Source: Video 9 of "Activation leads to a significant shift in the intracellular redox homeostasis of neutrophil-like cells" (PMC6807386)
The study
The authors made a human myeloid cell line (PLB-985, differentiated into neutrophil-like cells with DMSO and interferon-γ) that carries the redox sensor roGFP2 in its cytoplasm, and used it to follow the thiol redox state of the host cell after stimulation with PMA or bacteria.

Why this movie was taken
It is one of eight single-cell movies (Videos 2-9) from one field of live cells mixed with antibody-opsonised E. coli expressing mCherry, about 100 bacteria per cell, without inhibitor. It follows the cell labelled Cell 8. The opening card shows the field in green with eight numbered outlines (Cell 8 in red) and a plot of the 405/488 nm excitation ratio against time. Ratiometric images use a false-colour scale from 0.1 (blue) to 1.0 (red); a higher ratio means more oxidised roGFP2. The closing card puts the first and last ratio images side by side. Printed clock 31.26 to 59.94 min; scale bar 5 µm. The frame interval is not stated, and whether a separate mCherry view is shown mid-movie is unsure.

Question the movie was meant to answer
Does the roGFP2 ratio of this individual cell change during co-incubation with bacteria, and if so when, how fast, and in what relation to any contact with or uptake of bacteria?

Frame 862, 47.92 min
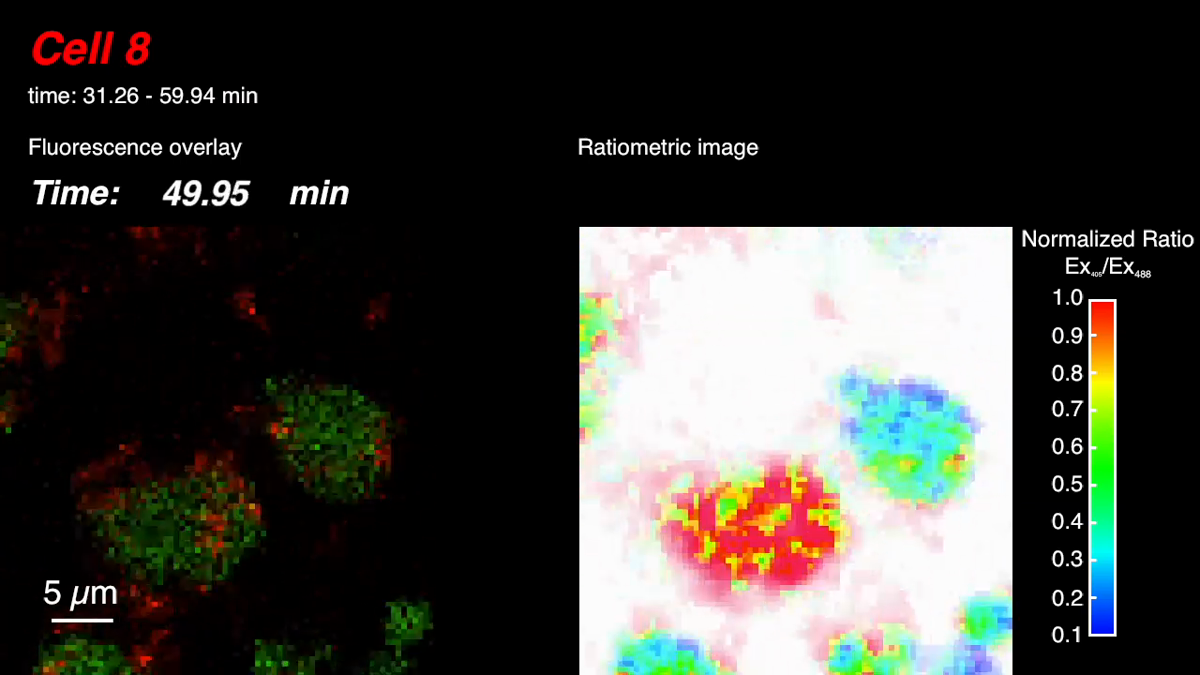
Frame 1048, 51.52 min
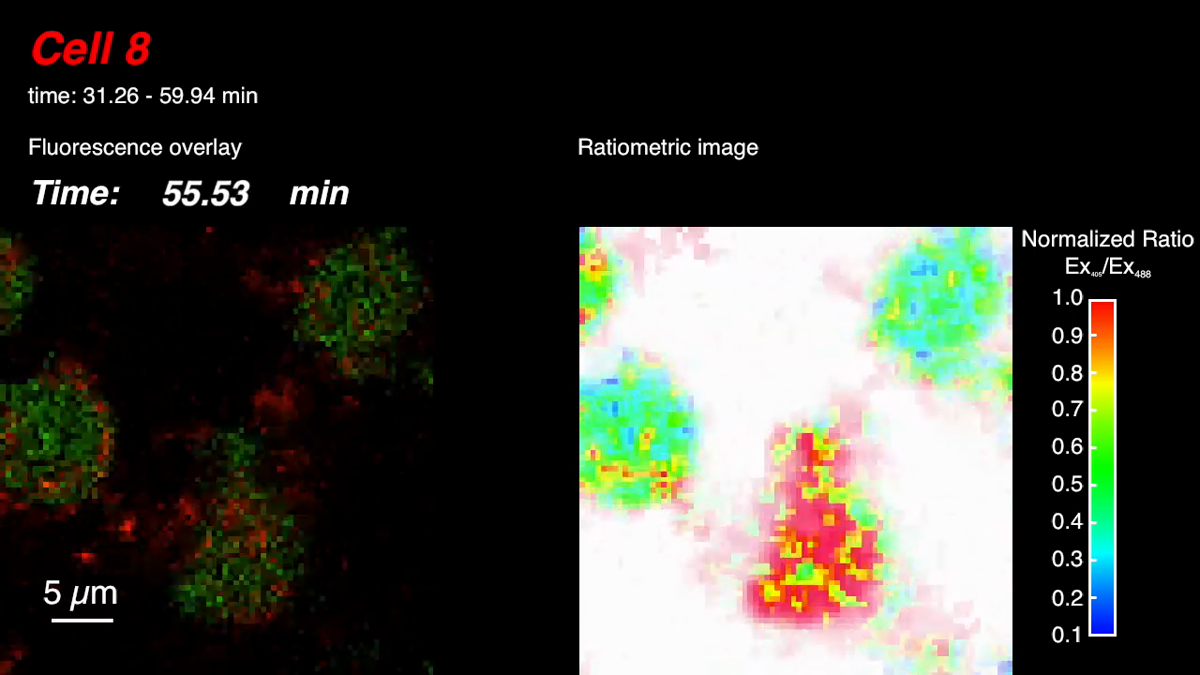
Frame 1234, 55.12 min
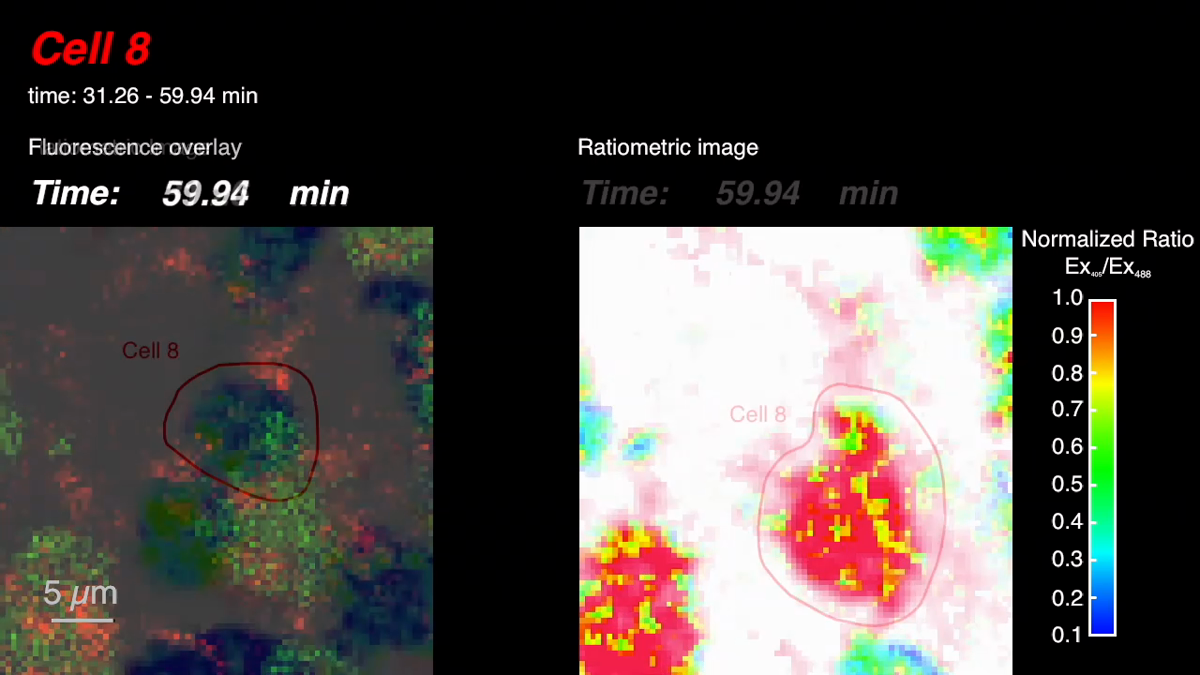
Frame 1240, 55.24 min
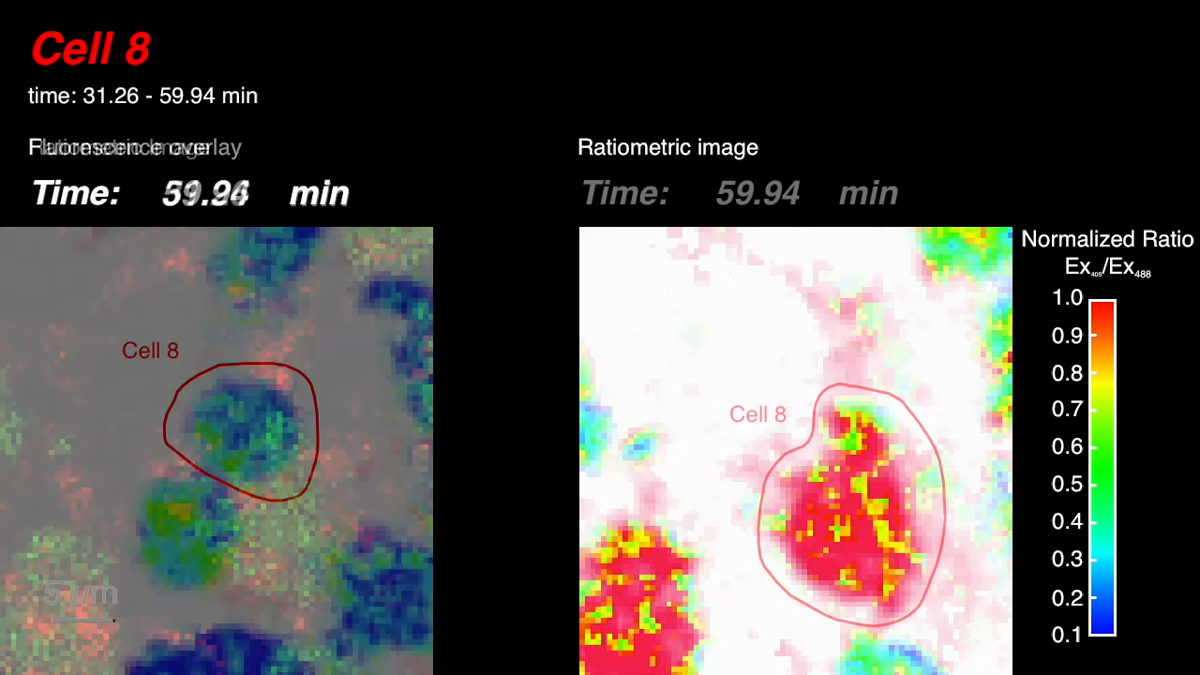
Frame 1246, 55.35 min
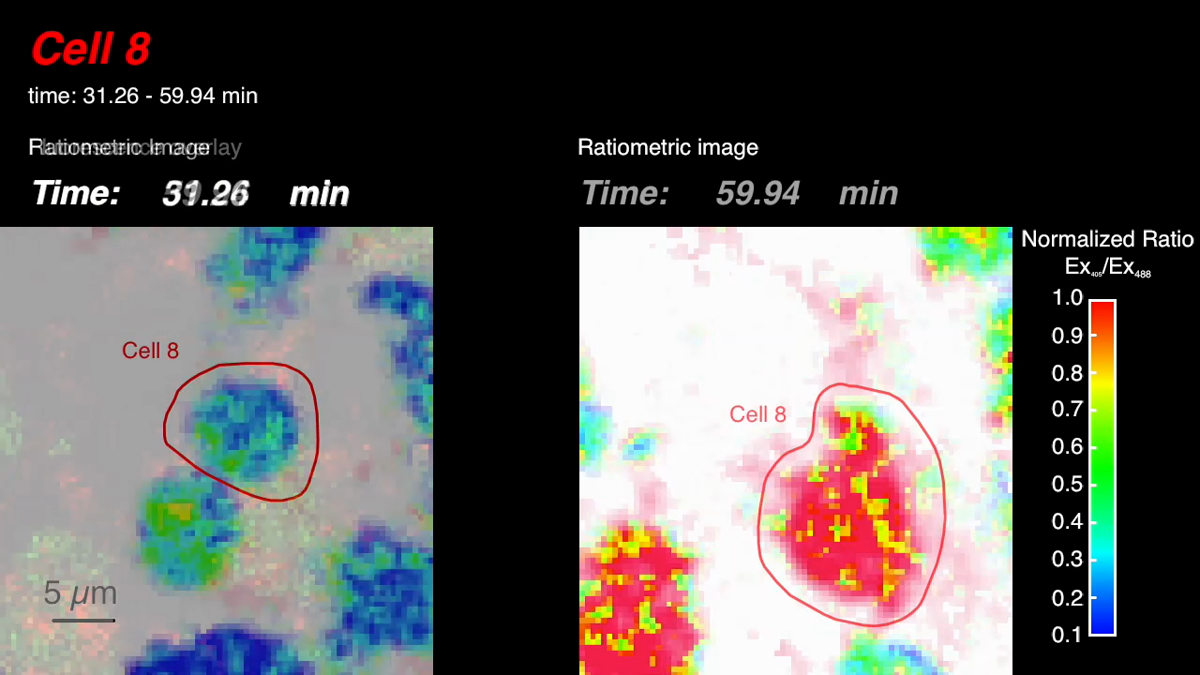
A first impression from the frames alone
A neighbouring cell may recover from partial oxidation while Cell 8 stays at the ceiling. Seen: the cell at this edge reads roughly 0.5-0.7 with some higher pixels at 49.5-53.3 min. It then reads about 0.4-0.5 at 54.6-55.9 min and about 0.2-0.35 at 57.2-58.4 min. Its height along the edge stays similar from 52 min, so it is probably, though not certainly, one cell. The notes looked for recovery only in Cell 8. Established: glutathione reductase and NADPH can re-reduce roGFP2 once oxidant supply falls. Inference: host oxidation may be reversible below a threshold, with Cell 8 having passed it. Alternatives are a different cell entering, or focus and background raising the earlier ratio. The right-hand neighbour also seems slightly higher near 53-55 min than at 57-58 min, which favours a shared optical effect for part of the change.

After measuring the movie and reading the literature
One oxidised phagocyte partly recovers beside Cell 8
In one movie, one neighbour that reads as partly oxidised shifts back towards the reduced state over about five minutes while the tracked Cell 8 stays at the top of the colour scale; this is one cell, and its cause was not tested.

The tests that would settle this cannot be run here: separate 405 and 488 images, the uncropped field, a focus stack, and a manipulation of oxidant supply. The claim is therefore limited to one cell in one movie.

The authors follow Cell 8 as its cytosol oxidises and stays oxidised. At the left edge of its crop, another phagocyte moves the other way. From frame 919 it can be followed as one object (overlap between successive images median 0.90, lowest 0.68). Its mean displayed ratio goes from 0.69 at about 52 min to 0.42 at about 57 min, then levels near 0.45. The fall is real on the display, but ends higher than the first reader judged and above rest.

Several artefacts fit poorly. Upper and lower halves fall together, as do pixels with little mCherry, and caps of matched size show the same drop. Cell 8 stays at the ceiling and the full field becomes more oxidised over those minutes. Green ends about a quarter brighter, which is what losing the roGFP2 disulphide would give if green is mainly 488-excited; that mapping is not stated.

Other measurements count against it. Green stops rising by about frame 1030 while the ratio keeps falling. Leaving out high-ratio patches shrinks the fall to about 0.2, and right-hand cells drop about 0.08 in the later part. Closeness to Cell 8 correlates with the ratio, although it was already near 0.7 with Cell 8 far away.

Partial re-reduction is my best reading, about 60% likely; a changing optical section or a departing high-ratio patch is the main rival. Earlier oxidation is inferred, since plotted cells begin near 0.2. Cause is untested. The proposed threshold is not supported: there is one recovering cell, Cell 8 is clipped, and Cell 1 stalls near 0.6 without recovery (Fig. 4B).

In two other single-cell movies, 0 of 26 tracks fell comparably. In Video 1, two events are possible repeats, a corner cell and a shrinking cell, neither secure.

The paper describes single cells as rising to a new steady state; its only re-reduction is a minor bulk dip after PMA. Reversible oxidation of a NOX-tethered roGFP in macrophages is known. What remains new is one host cell moving back during E. coli challenge, worth checking in the raw recording.

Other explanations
Changing optical section, or a high-ratio attached patch or bacterium moving out of view: about 20%. For: lower side reads about 0.1 higher, high-ratio pixels vanish, the cell rounds up, green rises early as more of the cell enters the frame. Against: upper half and low-mCherry pixels fall as much.
Light from oxidised Cell 8 beside it: about 5%. For: rho -0.79 with gap, though both follow time. Against: already about 0.70 before frame 919 with Cell 8 far away (gap 194 px), where identity is less secure.
Different cell entering: about 5%. Against: overlap at least 0.68 from frame 919; not excluded before 889.
Field-wide focus or background: about 7% as the main cause; may add up to about 0.08. For: right-hand cells fall 0.51 to 0.43 in the later part. Against: they start and end alike and Video 1 rises.
Edge-cap sampling: about 3%. Against: matched caps.

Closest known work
Nearest opened: PMC3660327 (passages read). NOX-tethered p47-roGFP in macrophages shows rapid reversible oxidation after endotoxin, and incomplete return in muscle after stimulation stops. Same: roGFP oxidised by NOX, then reduced again. Differs: probe location, cell, stimulus, no bacteria.
PMC6807386 (source, opened): same cells and sensor, small bulk re-reduction after PMA; E. coli only as rise then plateau.
PMC5839695 (passages read): roGFP2-Orp1 in E. coli recovers after low H2O2 but not 10 mM; bacteria, not host.
PMC11760813 (passages read), PMC8964420 and PMC4294471 (not opened): burst metabolism, and Grx1-roGFP2 in HIV-infected macrophages.
LEFT AS NEW: one untethered cytosolic-sensor host cell moving back during E. coli challenge while a neighbour does not. No report of this was found in a limited search.

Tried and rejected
- Identity swap for the main fall: rejected from frame 919; open before 889.
- mCherry contamination: red does not drop during the fall (28, 31, 28, 30, 33, 28) and low-mCherry pixels fall; red and ratio still correlate weakly.
- Cell 8 spill-over: made unlikely, not excluded. My near/far comparison returned no near cases and tested nothing.
- Field-wide change: rejected as the main cause only.
- Same cell in Video 1: Cell 8 lies outside its box.
- Video 1 tracking: short tracks (6 of 48 reach 60 points); 0.98 to 0.61 was a swap and 0.82 to 0.62 was noisy. Another first-pass fall, 0.40 to 0.24, was not inspected.
- Corner cell in Video 1: viewed; it turns from yellow-green to green-cyan by frame 2713 beside an oxidised neighbour, but is cut by the edge and later varies.

